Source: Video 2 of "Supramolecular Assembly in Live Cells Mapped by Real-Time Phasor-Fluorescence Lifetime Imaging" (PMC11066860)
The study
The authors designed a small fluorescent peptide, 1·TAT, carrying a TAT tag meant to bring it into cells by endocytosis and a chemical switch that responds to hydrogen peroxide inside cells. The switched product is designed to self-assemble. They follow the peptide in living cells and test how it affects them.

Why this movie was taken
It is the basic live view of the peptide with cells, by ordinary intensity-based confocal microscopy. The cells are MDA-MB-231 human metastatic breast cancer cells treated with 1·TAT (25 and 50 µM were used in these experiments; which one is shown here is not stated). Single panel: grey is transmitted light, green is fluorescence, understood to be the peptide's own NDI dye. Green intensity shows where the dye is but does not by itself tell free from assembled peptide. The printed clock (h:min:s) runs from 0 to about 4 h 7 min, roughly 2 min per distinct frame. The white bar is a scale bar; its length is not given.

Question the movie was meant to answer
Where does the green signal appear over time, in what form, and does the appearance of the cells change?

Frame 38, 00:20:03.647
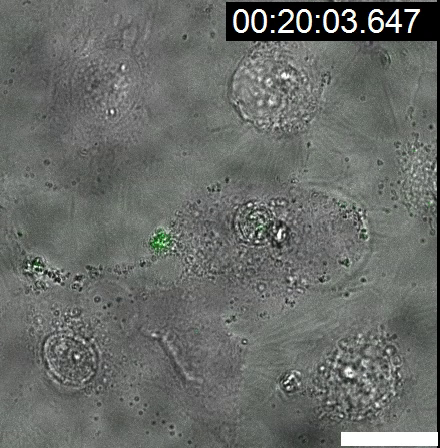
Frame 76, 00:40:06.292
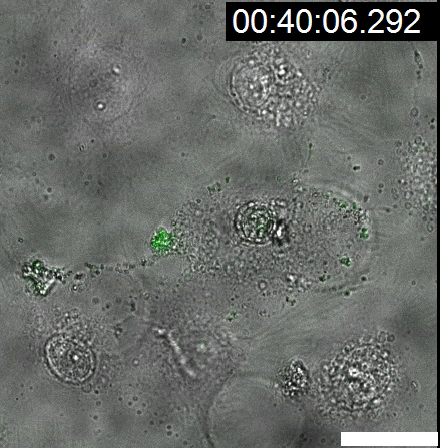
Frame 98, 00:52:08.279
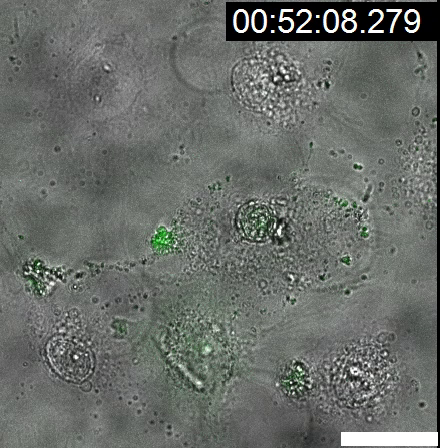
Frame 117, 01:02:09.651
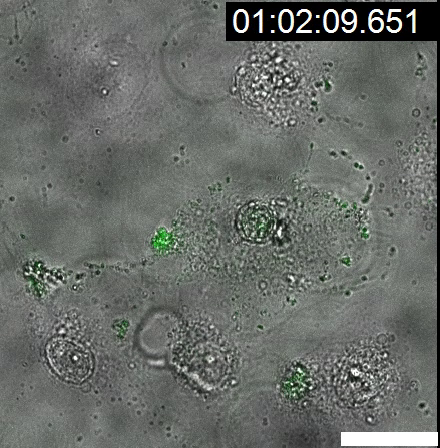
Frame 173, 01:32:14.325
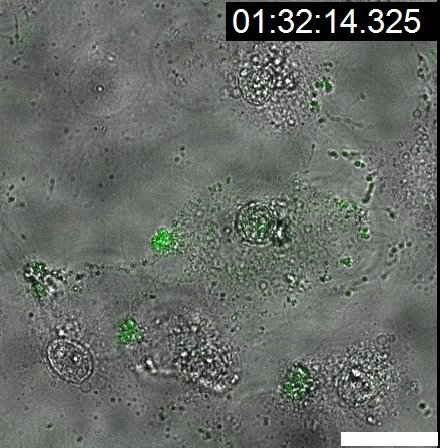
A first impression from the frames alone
Two clusters on opposite sides of one cell gain dye as that cell floods and empties. Seen: the left-hand cluster gains dye from about 44 min and the granular cluster beside the lower-right cell from about 50 min, while the cell between them fills (42-54 min) and then loses dye. The first bright cluster likewise appears at the margin of the central cell as that cell loses exclusion (4-6 min). Inference: a failing cell may release RNA, nucleotides, peroxide or already switched peptide, which condenses on nearby membrane. Peptide would then cluster at leak sites and not in endosomes. Coincidence is possible with so few events.

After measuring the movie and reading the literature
Two clusters light up as neighbouring cell floods
Two clumps beside a dying cell really do start to take up the fluorescent peptide while that cell floods and empties, but across six flooding cells no such link stands out from chance, so a dying cell seeding clumps on its neighbours is not supported.

The decisive tests could not be run: no movie carries a membrane-integrity, RNA or peroxide marker, and no cell was perturbed. The test that could be run, whether clusters start near floods more than chance predicts, came out against the proposed link, with low power.

The observation itself is right. A breast cancer cell below centre excludes the peptide for about 38 minutes, fills above the surrounding medium by 54, and is nearly empty by 62. A body on its left appears in transmitted light at 40-42 minutes and gains dye from 42-48. A granular body on its right, dark since about 24 minutes and touching another failed cell, gains dye from 48. This is one flood and two clusters.

The left body lies on the flooding cell's own edge, so it is probably not a neighbour. In the main movie, clusters starting at 40-60 minutes are 6 of 10 near the cell and 10 of 40 far from it (p=0.056), but 3 of 7 without the chosen clusters (p=0.38). In the wider lifetime view of the same recording, 2 of 6 flooded cells have a cluster on their footprint within about 20 minutes, or 1 of 5 leaving out this event. Permutation is null, but detection mis-timed both known clusters, so it is weak.

The lifetime view is more informative. The right body, and the earlier central cluster, first hold monomer-class dye and switch later; the right one waits about 35 minutes. The left one cannot be separated from the flooding cell's glow. Among 36 other timed puncta, 27 switched after onset, 1 together and 8 before.

The best reading, at about even odds, is that these two bodies are parts of dying cells that take up free peptide, with assembly following. Ownership and permeability are inferred. Two of two late-dying cells in the independent field stain at their own margins. Against it, four of six flooded cells gained no prompt cluster, the right body stained 30 minutes after its presumed owner failed, one switched cluster preceded the flood beside it, and dye-excluding cells contain green dots, which suits the authors' endosomal account.

Figure 4 already shows this field, with arrows on these clusters and the red-to-green change; the text explains extrusion on contraction. SI image pages were not viewed. What is left as new is the flood-and-empty time course and a weak negative test. Imaging with a membrane-integrity dye would show whether each cluster follows failure of its own cell.

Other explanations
1. Leak product (RNA, nucleotide, peroxide, switched peptide) condenses on neighbours: about 15%. FOR: R rises 5-8 min after the flood starts beside it; first detections at 40-60 min are 6 of 10 within 120 px vs 10 of 40 beyond, Fisher p=0.056. AGAINST: without L and R, 3 of 7 vs 10 of 40, p=0.38; permutation over six floods observed 2-6 vs expected 0.9-6.6, all p>0.2, and 0-4 vs 1.5-5.5, p 0.87-1.0, with flood peaks. The flood at (443,741), peak 1.83x, gave no comparable cluster for about 45 min; the northern one none through 128 min. Lysate did not aggregate 1·TAT (Fig. S57 caption), though that is detergent lysate. Monomeric 2 may share R's red class, so leaked switched monomer is not excluded.
2. Authors' account, assembly in endosomes then extrusion on contraction: about 25%. FOR: their electron microscopy (Fig. 3); green dots in dye-excluding cells; 8 of 36 puncta switched colour before detected onset. AGAINST for R: it was dark first, then monomer class for about 35 min. Unlabelled precursors remain possible.
3. Collapse of the large clear bleb beside R: about 6%. Its ring fades at 52-60 min, after R's onset, and the region stays dim.
4. Focus, gain or compression artefact: about 4%. Different onsets within one frame and the lifetime view argue against it.

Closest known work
Nearest opened: PMC11066860, the source. Same: these clusters, their rough timing and the red-to-green change. Differs: read as endosomal assembly then extrusion; flooding and neighbour timing not discussed in passages read. Left as new: only the flood-and-empty time course and a negative neighbour test.
Also opened, passages only: PMC3904941, arginine-peptide entry in HeLa through surface binding and endosomes; no dying-cell clusters in those passages.
Search abstracts only, not opened, so leads: PMC11292251 (nona-arginine enters E. coli in quantity after membrane damage; bacteria, no assembly); PMC9947010 and PMC8213124 (apoptotic blebs concentrate calreticulin or bind chemokines; no penetrating peptide).
Six title-and-abstract searches gave no paper on clusters seeded next to a leaking cell; that is weak evidence of absence.

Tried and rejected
Onsets by distance from the flooding cell: p=0.056, lost when the chosen clusters are removed. Space-time permutation over six floods: null with flood peaks and flood starts. Its power is low and its detection imperfect: L got a false onset at t=0 and R an early one (38 min); before a check, L was set by hand to 46 min and one eye-found cluster near the south-east flood was added. It did not cleanly recover the known case unaided, so the null does not prove absence. The six floods were chosen from maps because simple thresholding gave many background detections before about 10 min. Bleb rupture as trigger for R: wrong order. Claim from my first draft that both L and R filled as monomer: narrowed, because L's red signal is mixed with the flooding cell's.

